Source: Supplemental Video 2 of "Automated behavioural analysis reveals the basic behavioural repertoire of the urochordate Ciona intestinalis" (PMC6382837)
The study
The authors film free-swimming Ciona intestinalis larvae, track them automatically and use unsupervised clustering of speed, acceleration and turning to sort their behaviour into modes.

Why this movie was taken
It is one of five example videos illustrating the modes. A larva is in a round agarose arena (10 mm diameter in the methods) under infrared light; no stain. The tracked point is mostly the head. Coloured dots are its positions over the 50 frames used to assign the current mode: per the video caption, red for the 25 preceding and green for the 25 following (a figure legend states the reverse). Blue text is the assigned mode; "NA" appears to mean none assigned. The full set is 01-02 Inactive, 03 Small twitches, 04 Large twitches, 05 Collision or deceleration, 06-07 Mode change, 08-09 Slow and medium swimming, 10-11 Fast swimming. Analysed recordings were at 30 frames/s; this movie's playback rate, larval age and treatment are not stated. No clock or scale bar is mentioned.

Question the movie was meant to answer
What does the larva do over time, and how does its visible movement correspond to the assigned labels?

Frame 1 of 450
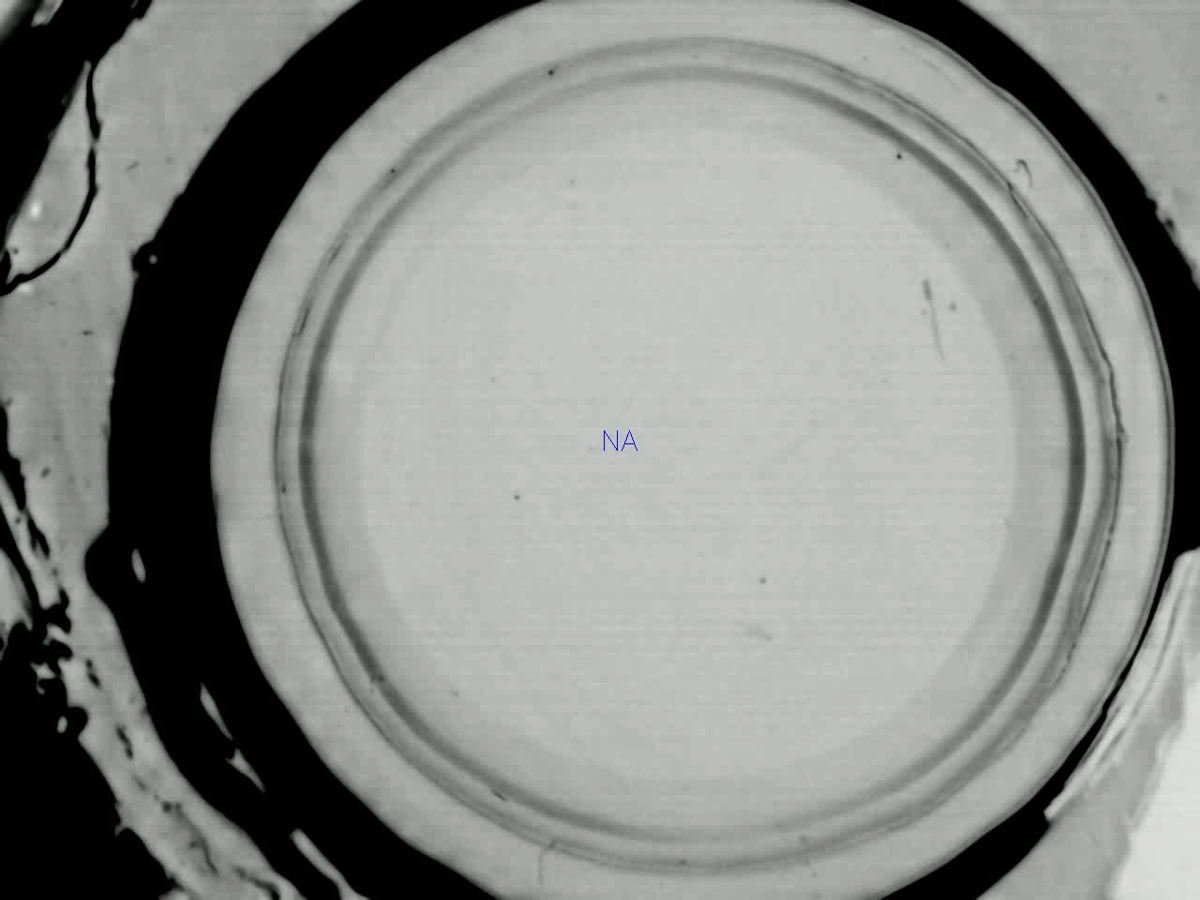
The animal is a Ciona larva, a non-feeding chordate tadpole that swims before settling and metamorphosing. From other work, its trunk carries adhesive papillae and a brain vesicle with a pigmented otolith and ocellus. Its tail holds a notochord, a dorsal nerve cord and a band of 18 muscle cells on each side (PMC8688927). Motor neurons of the motor ganglion, at the base of the tail, excite these muscles by acetylcholine. Alternating left-right contraction bends the stiff notochord and drives swimming, while isolated contractions give flicks or twitches. The central nervous system has only 177 neurons (PMC5140270), so the experiment asks how many distinct actions so small a circuit produces, using speed, acceleration and turning as its readout.

The best candidate for the larva lies in open water a short way inside the agarose wall: a thicker, darker trunk with a thin, nearly straight tail, about 1.1 mm long if the inner ring is the 10 mm arena. The straight tail shows no bend at this instant and would suit a resting larva, but one frame cannot exclude a pause between beats. The label is NA and no track dots are drawn, probably because the classifier lacks the 25 preceding frames, so NA says nothing about activity.

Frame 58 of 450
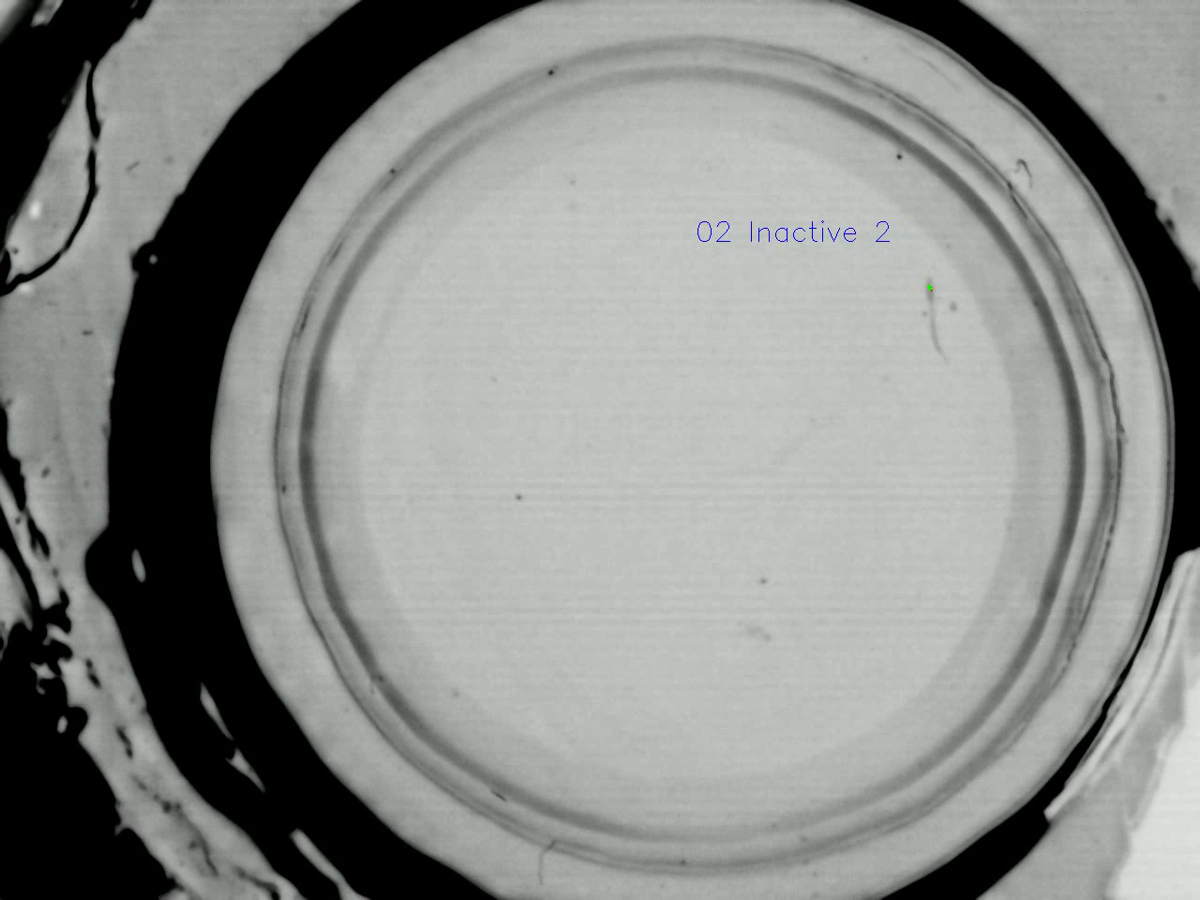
The larva has already twitched twice without swimming, and is resting again at frame 58. At frames 27 to 31 its tail bows for about 0.15 s (at 30 frames/s) with the concave side facing the nearer wall, and the trunk tips toward that wall. A double bend to the same side follows at 39 to 44. Between bends the tail returns to a gentle distal curve, and the trunk keeps its site. Probably short motor-ganglion discharges shorten one muscle band and the elastic notochord restores the tail. From other work, activating one MN2 motor neuron contracts only the muscle on its own side (PMC9880257).

The label reads "02 Inactive 2" from frame 26, straight through both bends. It replaced NA when 25 earlier frames became available, so that change reflects the analysis window. "Inactive" therefore includes visible muscle contraction here: the trunk recoils too little to change a track-based score.

From other work, Ciona larvae swim in bouts separated by pauses, and GABA and glycine signalling shapes their motor output. The missing swimming rhythm could reflect low or inhibited motor drive. Adhesion or lying on the agarose could also hold the trunk at its site, but neither can be seen.

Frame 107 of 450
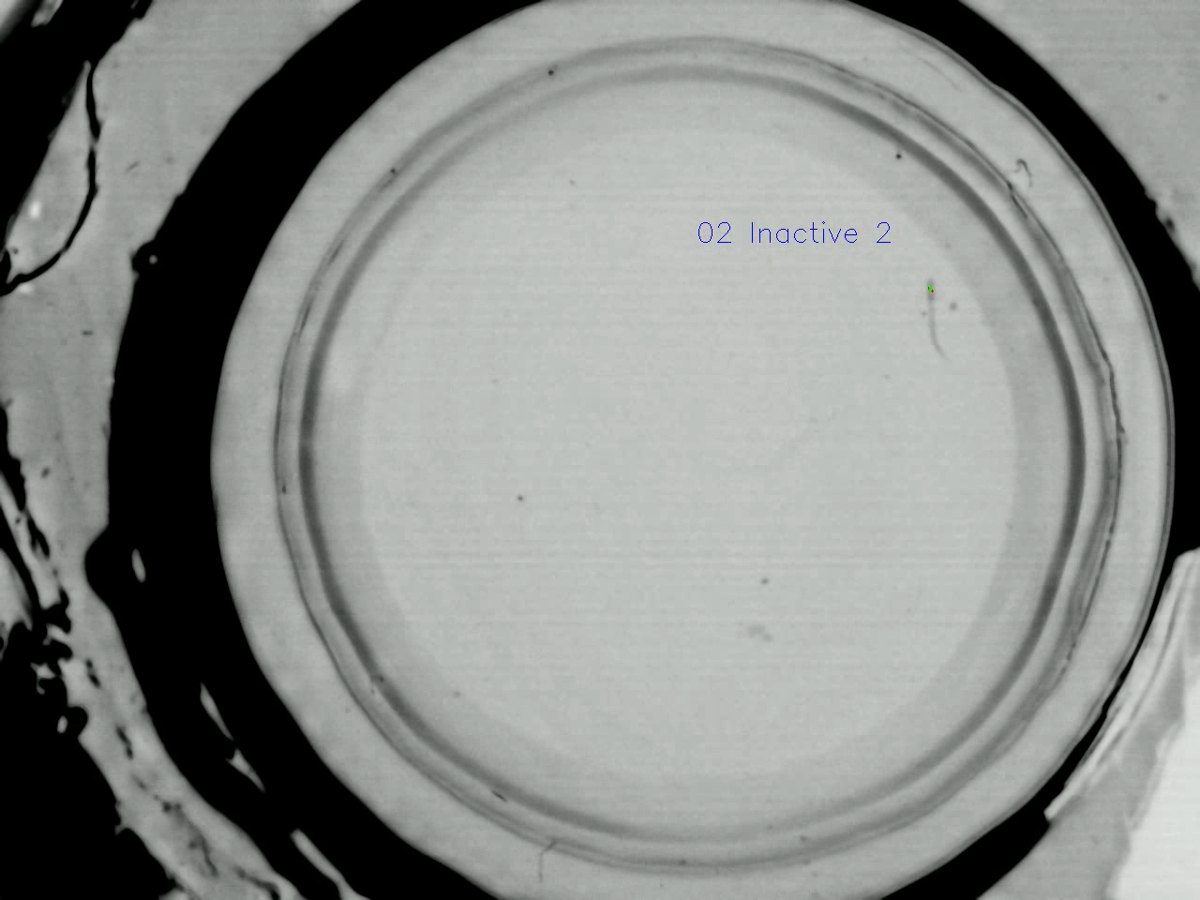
The larva rests for about 1.5 s, makes one small twitch, and rests again, with no swimming bout starting. Its tail holds a gentle distal curve from frame 59 to 88. At 89 to 95 it bows moderately, with the concave side again facing the nearer wall and the trunk tipping slightly, and by 97 it has relaxed. The trunk keeps its site throughout. Probably a weaker motor-ganglion discharge than those near frames 30 and 43 shortened the same muscle band.

The label follows this poorly. It switches briefly to "03 Small Twitches" at 73, 75 to 80 and 85 to 86, when the tail shows no clear bend, and reads "02 Inactive 2" during the bend itself. The 25-frame look-ahead includes the coming bend in most of those windows, but windows centred on the bend include it too. The short switches therefore look more like a score hovering near a boundary than separate contractions.

The rest before the twitch is much longer than a swimming tail beat, which lasts 25 to 100 ms in other work (PMC2822779). Probably rhythmic drive from the motor ganglion is absent, but these frames cannot separate active inhibition, lack of excitation and attachment.

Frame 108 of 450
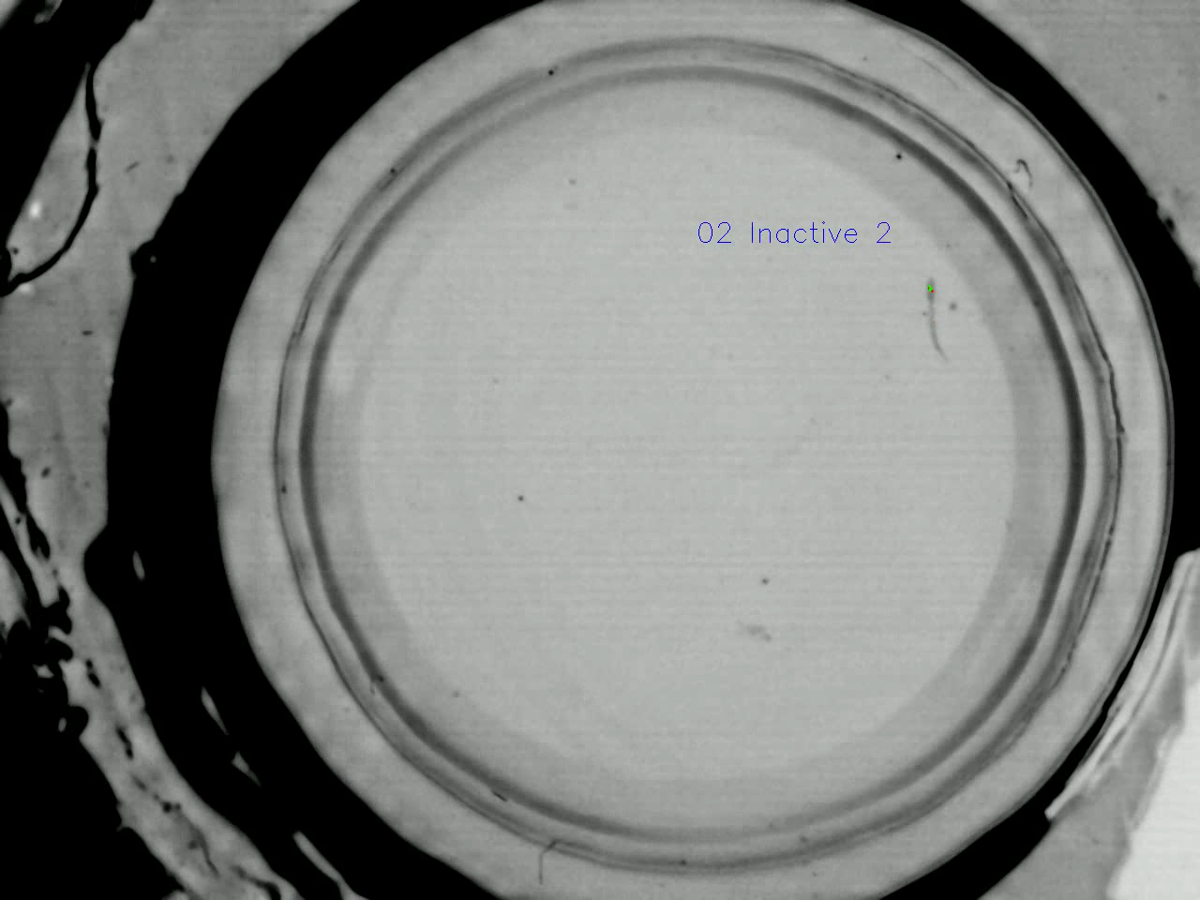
The larva did not visibly change: it is still at rest, with the trunk in the same place and heading and the tail holding the same gentle curve. One frame is only about 33 ms if playback is 30 frames/s. From other work, that is of the order of a single swimming tail beat, so this pair could catch part of a beat or flick but says little about the longer pause. No bend appears, so there is no sign here of the tail muscles contracting on either side.

The track positions still form one tight cluster on the trunk. Because they cover about 25 frames before and 25 after this one, they indicate that the trunk stays put for most of the next second as well. "02 Inactive 2" still fits, and the cause of the quiet, whether neural or mechanical, remains open.

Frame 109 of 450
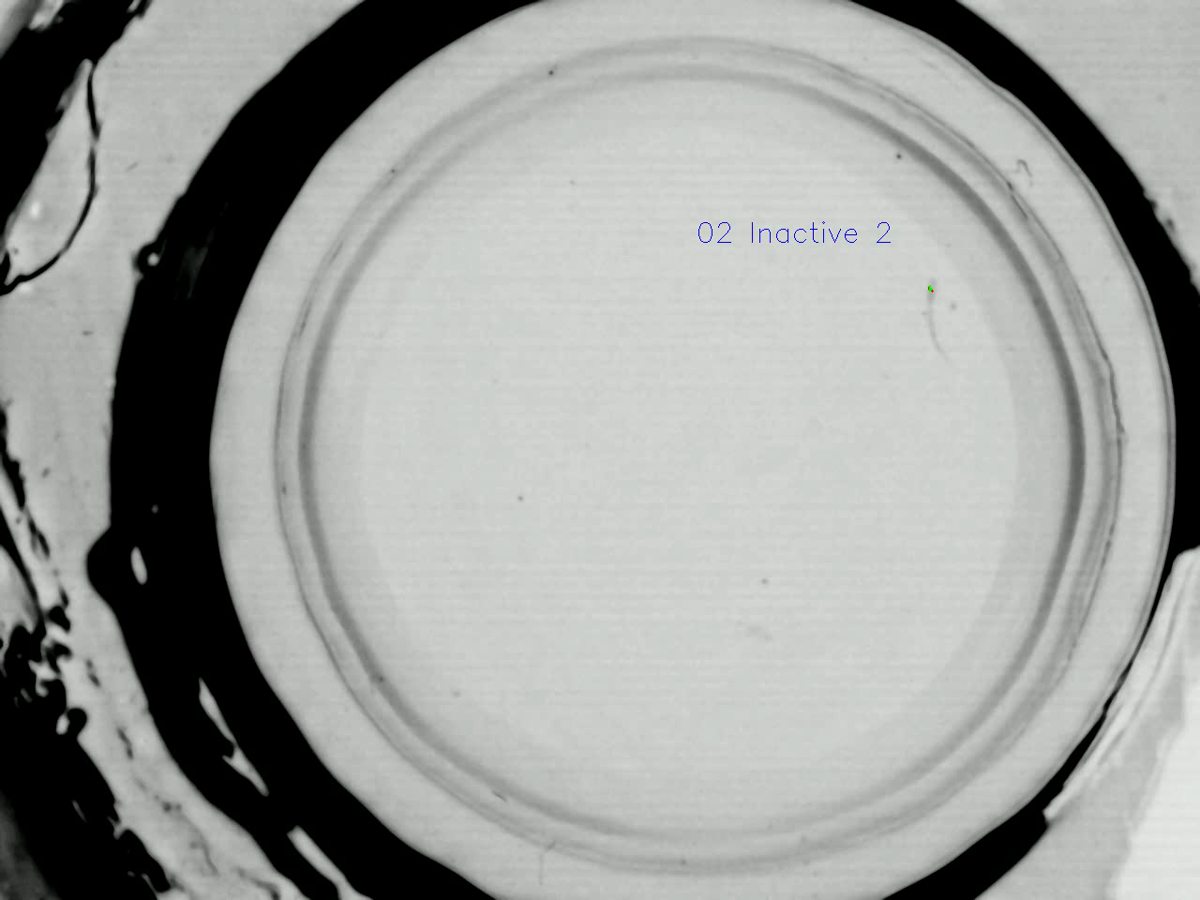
The larva may be starting another small tail bend, with its trunk still at the same site and no sign of a swimming bout. The distal tail looks slightly more curved than at frame 108, and the trunk has tipped a little toward the nearer wall. The whole scene brightens at this step and the tail loses contrast, so on this frame alone I would not insist on muscle contraction.

The brightening follows a smaller dimming at frame 108. The gaps outside the arena look wider because the scene is brighter, while specks in the water keep their places, so this is a lighting or exposure transient rather than a jump to later recording. Timing across it can still be read as nearly continuous.

"02 Inactive 2" is unchanged. If visible light rose, the ocellus could sense it, but any movement this quick would be hard to call a response.

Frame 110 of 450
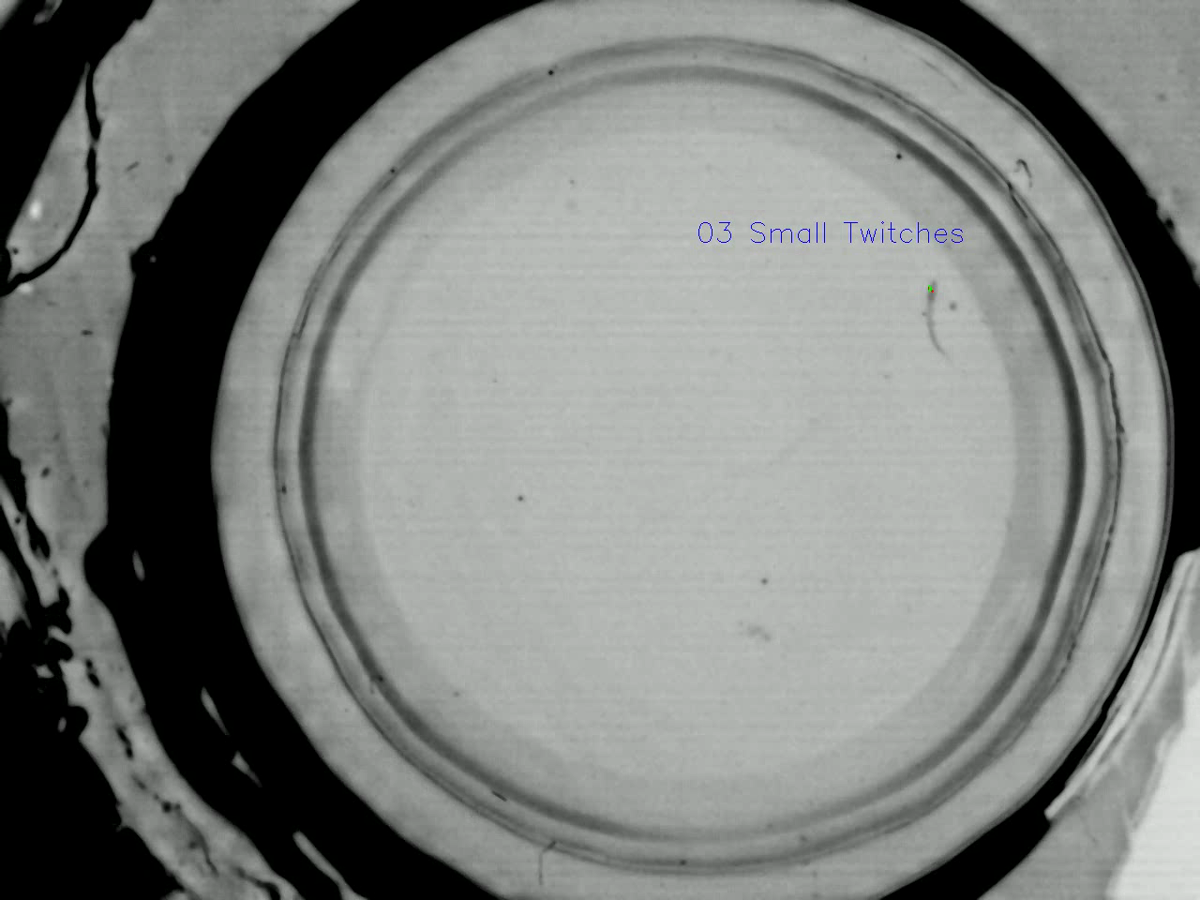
The larva makes a small one-sided tail bend, without swimming, and the label changes from "02 Inactive 2" to "03 Small Twitches". The tail is bowed with its concave side toward the nearer wall, and the trunk tips the same way by roughly ten degrees. The scene is dim again, but it was equally dim at frame 108 when the tail and trunk were not bent, so darkness alone does not explain the posture. Probably a brief motor-ganglion discharge shortened the same muscle band as in the earlier twitches, less strongly than near frame 30.

The label summarises about 25 frames on either side, so its agreement with this single frame may be chance. Lighting flicker could also have nudged the score.

From other work, Ciona larvae of suitable age swim when visible light dims, a response mediated by ocellus photoreceptors (PMC6499539). The bend falls during the flicker, but similar bends came earlier in steady light, and camera brightness need not reflect visible light, so I would not link the two.

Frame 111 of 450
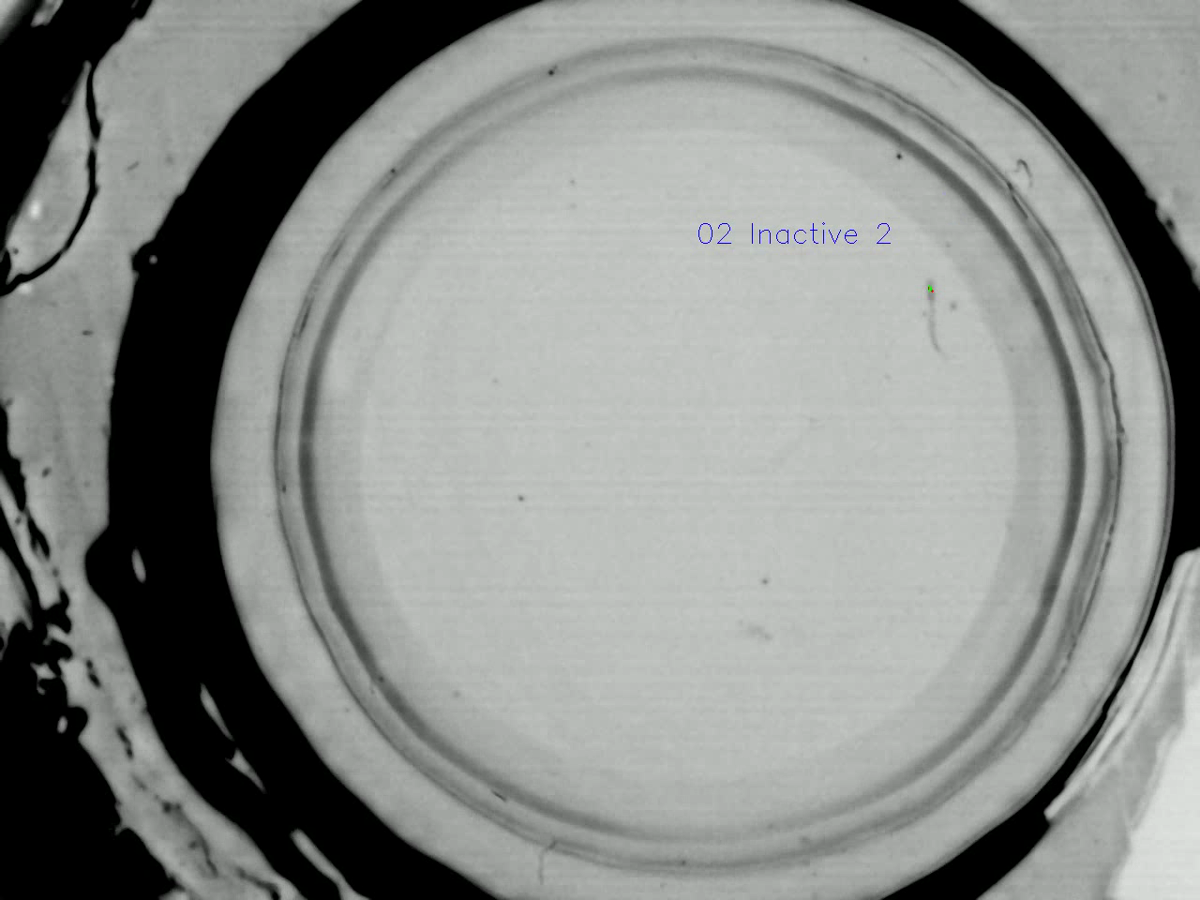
The larva relaxes its small bend within about one frame: the trunk swings back and the bowed tail opens, though its tip keeps a slight hook. No swimming bout has begun. This fast opening suits a very brief contraction of one muscle band followed by elastic recoil of the notochord, although weak opposing contraction could help.

The label returns to "02 Inactive 2" after a single frame of "03 Small Twitches". Neighbouring 50-frame windows share nearly all their positions, so a change lasting one frame marks a borderline score rather than the start and end of an action. Its coincidence with the bend at frame 110 is therefore weak evidence that the label detected it.

Brightness is back to its earlier level, which confirms a transient flicker. The larva shows no sustained response to it.

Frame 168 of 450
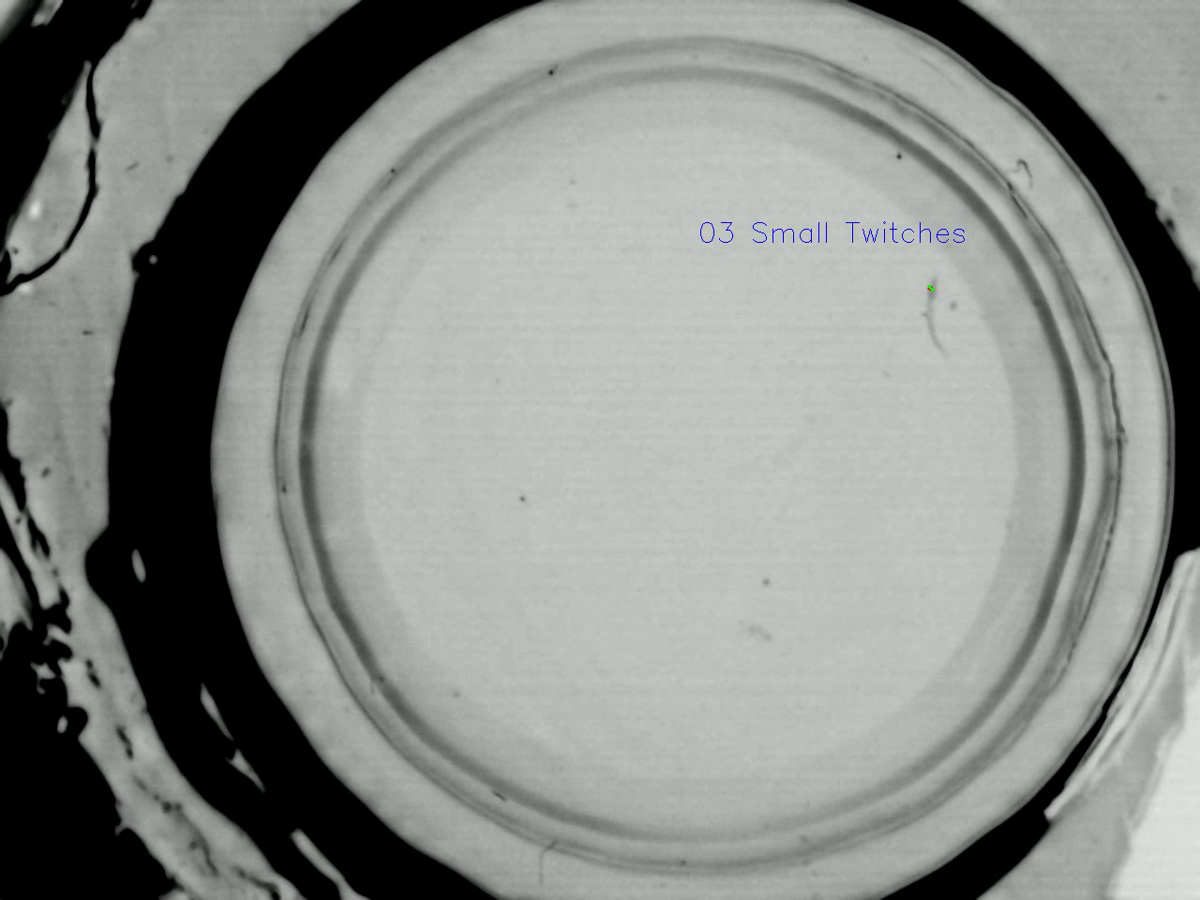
The larva has entered a run of small, one-sided tail contractions without swimming. After straightening fully around frames 122 to 125, its tail bends briefly near 131 and 136, more deeply at 141 to 142 and 151 to 155, and again by frame 168. Each bend has its concave side facing the nearer wall and tips the trunk the same way, and the tail opens between them. The larger bends are only 12 to 15 frames apart, under 0.5 s at 30 frames/s, so the motor circuit is more active than in the earlier stretch, where gaps reached about 1.5 s.

Probably the motor ganglion discharges repeatedly to one muscle band. With no bend to the opposite side and almost no travel, a swimming rhythm is absent. The repetition to one side makes passive water movement unlikely.

"03 Small Twitches" begins at frame 140 and persists to 168. Its windows now hold several bends each, unlike the windows labelled Inactive earlier, so the label may need clustered twitches rather than a single one. The trunk recoils by only a few hundredths of a millimetre at the tracked point, so the track understates the tail's action.

